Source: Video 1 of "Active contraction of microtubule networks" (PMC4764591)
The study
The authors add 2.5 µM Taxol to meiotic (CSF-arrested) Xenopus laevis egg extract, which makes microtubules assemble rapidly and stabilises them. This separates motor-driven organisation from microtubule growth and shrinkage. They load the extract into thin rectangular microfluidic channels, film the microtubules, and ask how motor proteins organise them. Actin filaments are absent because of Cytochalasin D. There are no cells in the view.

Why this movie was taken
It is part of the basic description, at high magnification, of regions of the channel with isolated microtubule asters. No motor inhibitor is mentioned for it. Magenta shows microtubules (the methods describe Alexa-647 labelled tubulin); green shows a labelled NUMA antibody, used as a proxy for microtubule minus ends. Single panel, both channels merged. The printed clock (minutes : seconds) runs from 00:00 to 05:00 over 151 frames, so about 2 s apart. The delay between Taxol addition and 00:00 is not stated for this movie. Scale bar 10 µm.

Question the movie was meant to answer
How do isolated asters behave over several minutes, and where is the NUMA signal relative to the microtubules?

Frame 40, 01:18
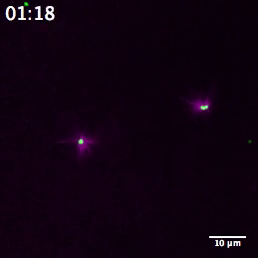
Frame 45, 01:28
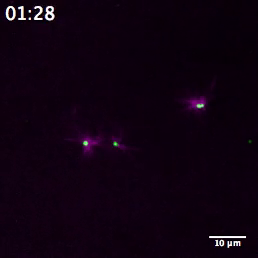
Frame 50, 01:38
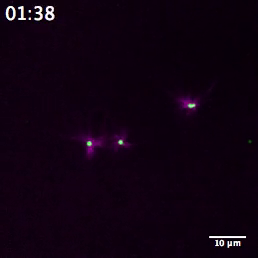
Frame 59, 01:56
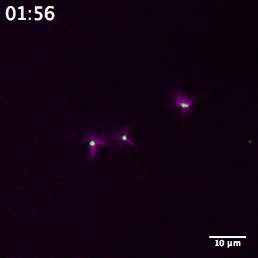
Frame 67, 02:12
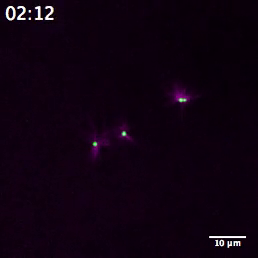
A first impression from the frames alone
Merging asters stop at core-to-core contact: NUMA foci touch but do not coalesce. Seen: the first pair's two NUMA spots meet near 01:18 and are still a two-lobed body at 05:00. The second pair stops at about 1.25 µm spacing, close to one core diameter. The lobes neither round up nor clearly equalise; in several frames one lobe stays dimmer. Established: dynein and NUMA cluster minus ends into poles, and NUMA can form liquid-like droplets in some settings. Inference: each core behaves as a solid, crosslinked unit that resists interpenetration, so aster joining and minus-end mixing may be separate steps, the second slow or blocked when microtubules are stabilised. The second pair is followed for only seconds after contact.

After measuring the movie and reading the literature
Joined asters keep two separate NUMA cores
In the one pair of joined microtubule asters filmed for more than three minutes after meeting, the two NUMA-marked centres did not become one, and in the flat image they later appeared farther apart again.

First, what cannot be tested here. The movie is one plane, so depth and true contact are unknown; there is no bleaching, so exchange of NUMA is unknown; and dynein was not inhibited in this event. The claims below rest on one pair followed for about 220 s after meeting.

Taxol-stabilised asters in egg extract attract one another, and the paper calls the outcome coalescence or fusion. In the right-hand pair the minus-end centres, marked by NUMA antibody, do not become one focus while filmed. They approach from 5.1 µm to under 1 µm by frame 40 and sit about 0.8-0.9 µm apart until frame 94. Real lobes recombined at known distances show that the fit recovers 0.8 µm as 0.76-0.85 and complete overlap as 0.36-0.53. The foci were therefore not superimposed in projection, though 0.8 µm is near the limit of the method. The dimmer lobe was 0.65 as bright as its partner before meeting and 0.52-0.63 in frames 100-151, so they had not equalised. Ratios at closest approach are unreliable and I do not use them.

The first reader missed a second event. Between frames 94 and 104 the lobes move from 0.86 to 1.36 µm apart, later about 1.46. 'Stop at contact' is thus wrong as worded. Either a tilted doublet lay flat, or the foci truly parted. The pair dims relative to its neighbours as it widens and is bright again after a focus step, which favours a change in depth; yet it was hardly dimmer when short, which speaks against strong tilt. I favour tilt, without deciding.

Contact is also unproven: compact specks look nearly as wide as the cores. The second pair is flat for only about 6 s at 1.23 µm, shorter than earlier pauses that ended in renewed approach, so it adds nothing to the claim of a stop.

That joining and minus-end mixing can be separate steps over minutes is supported in this one pair. That cores are solid, crosslinked and impenetrable is untested. Low turnover under Taxol, the steric crowding in the paper's model, or crosslinking by the antibody would all serve.

Fig. 1C already shows a two-lobed core at 90 s, unremarked, and Fig. 1G shows many NUMA puncta in one structure. The nearest known result is kinesin-4 asters that merge into elongated structures with lengthening cores. NuMA has been described as liquid and as solid when Aurora A is inhibited. The finding is a modest caveat to the word 'fuse'. Video 2 has no NUMA channel, so it cannot be repeated there.

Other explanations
1. TILT IN DEPTH as the cause of the later widening (about 60%). A doublet about 1.5 µm long tilted about 55° would appear 0.81 µm long.
For: one plane; bearing constant; the pair loses focus as it widens (R/L 0.62 to 0.49, recovering to 0.69 after the focus step); lobe ratio shifts at that step (0.52 to 0.63).
Against: the short phase is hardly dimmer than the final phase (R/L 0.62±0.03 against 0.64-0.69), though about 1.2 µm of depth difference is needed. Depth of focus is not given.

2. REAL PARTIAL RE-SEPARATION (about 27%).
For: the change is far larger than fit error.
Against: no z data; focus changed at the same time.

3. NEVER JOINED, PROJECTION ONLY (about 10%).
Against: the pair travels together for over 3 min within one halo.

4. DISPLAY, FOCUS OR FIT ARTEFACT making one focus look like two (<3%).
Against: lobes tracked from two asters; spacing unchanged across the frame 122-123 step; full-overlap controls return 0.36-0.53.

5. SLOW LIQUID COALESCENCE (about 15%, on the material question).
For: contact unproven, observation short.
Against: no rounding and no equalisation by frames 100-151.

6. ANTIBODY CROSSLINKING of NUMA (about 15% as a contributor). Labelled antibody is present throughout; no unlabelled control, not testable here.

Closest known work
NEAREST, opened (searched passages): PMC9835929. Kinesin-4 and stabilised microtubules: asters merge and yield elongated worm-like structures; the major/minor moment ratio of motor-rich cores doubles at roughly constant mean volume. Same: merged cores elongate rather than round up. Different: purified kinesin-4, tens of minutes, 3D moments.
Left as new: in egg extract, two NUMA (minus-end) foci of one joined pair remain resolvable for about 220 s, with an ambiguous later widening.

PMC4764591 (opened): same movie, called coalescence.
PMC8660824 (opened): NuMA condensates in nocodazole-treated human cells fuse and divide like liquid and recover fast after bleaching; runs against the 'solid' reading.
PMC12669695 (opened): NuMA at poles is dynamic, becoming solid on Aurora A inhibition; questions the droplet conditions. Human cells, no aster pairs.
PMC10881172 (opened): RanGTP asters in egg extract; dynein/dynactin/NuMA move minus ends together. No core fusion test in the passages found.
PMC11812572 (abstract only): NuMA-dynein carries minus ends to other minus ends.
PMC4501430 (abstract only): mouse oocyte MTOCs regroup and merge into poles.

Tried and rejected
- Duplicate frames: none.
- One focus misread as two: rejected by tracking and by composites at known spacing; the ellipse is only modestly worse in frames 52-92.
- Saturation or brightness bias: composites at 60% brightness recover the same spacing.
- My own earlier use of the lobe ratio at close range: withdrawn, the control does not recover it below about 1 µm. Before-contact against frames 100-151 still holds.
- 'Spacing equals one core diameter': not accepted, specks are nearly as wide as cores.
- Left pair 'stopped': not accepted, earlier pauses were longer.
- Widening made by the 122/123 step: rejected, it came about 20 frames earlier. Widening free of any focus change: also rejected.

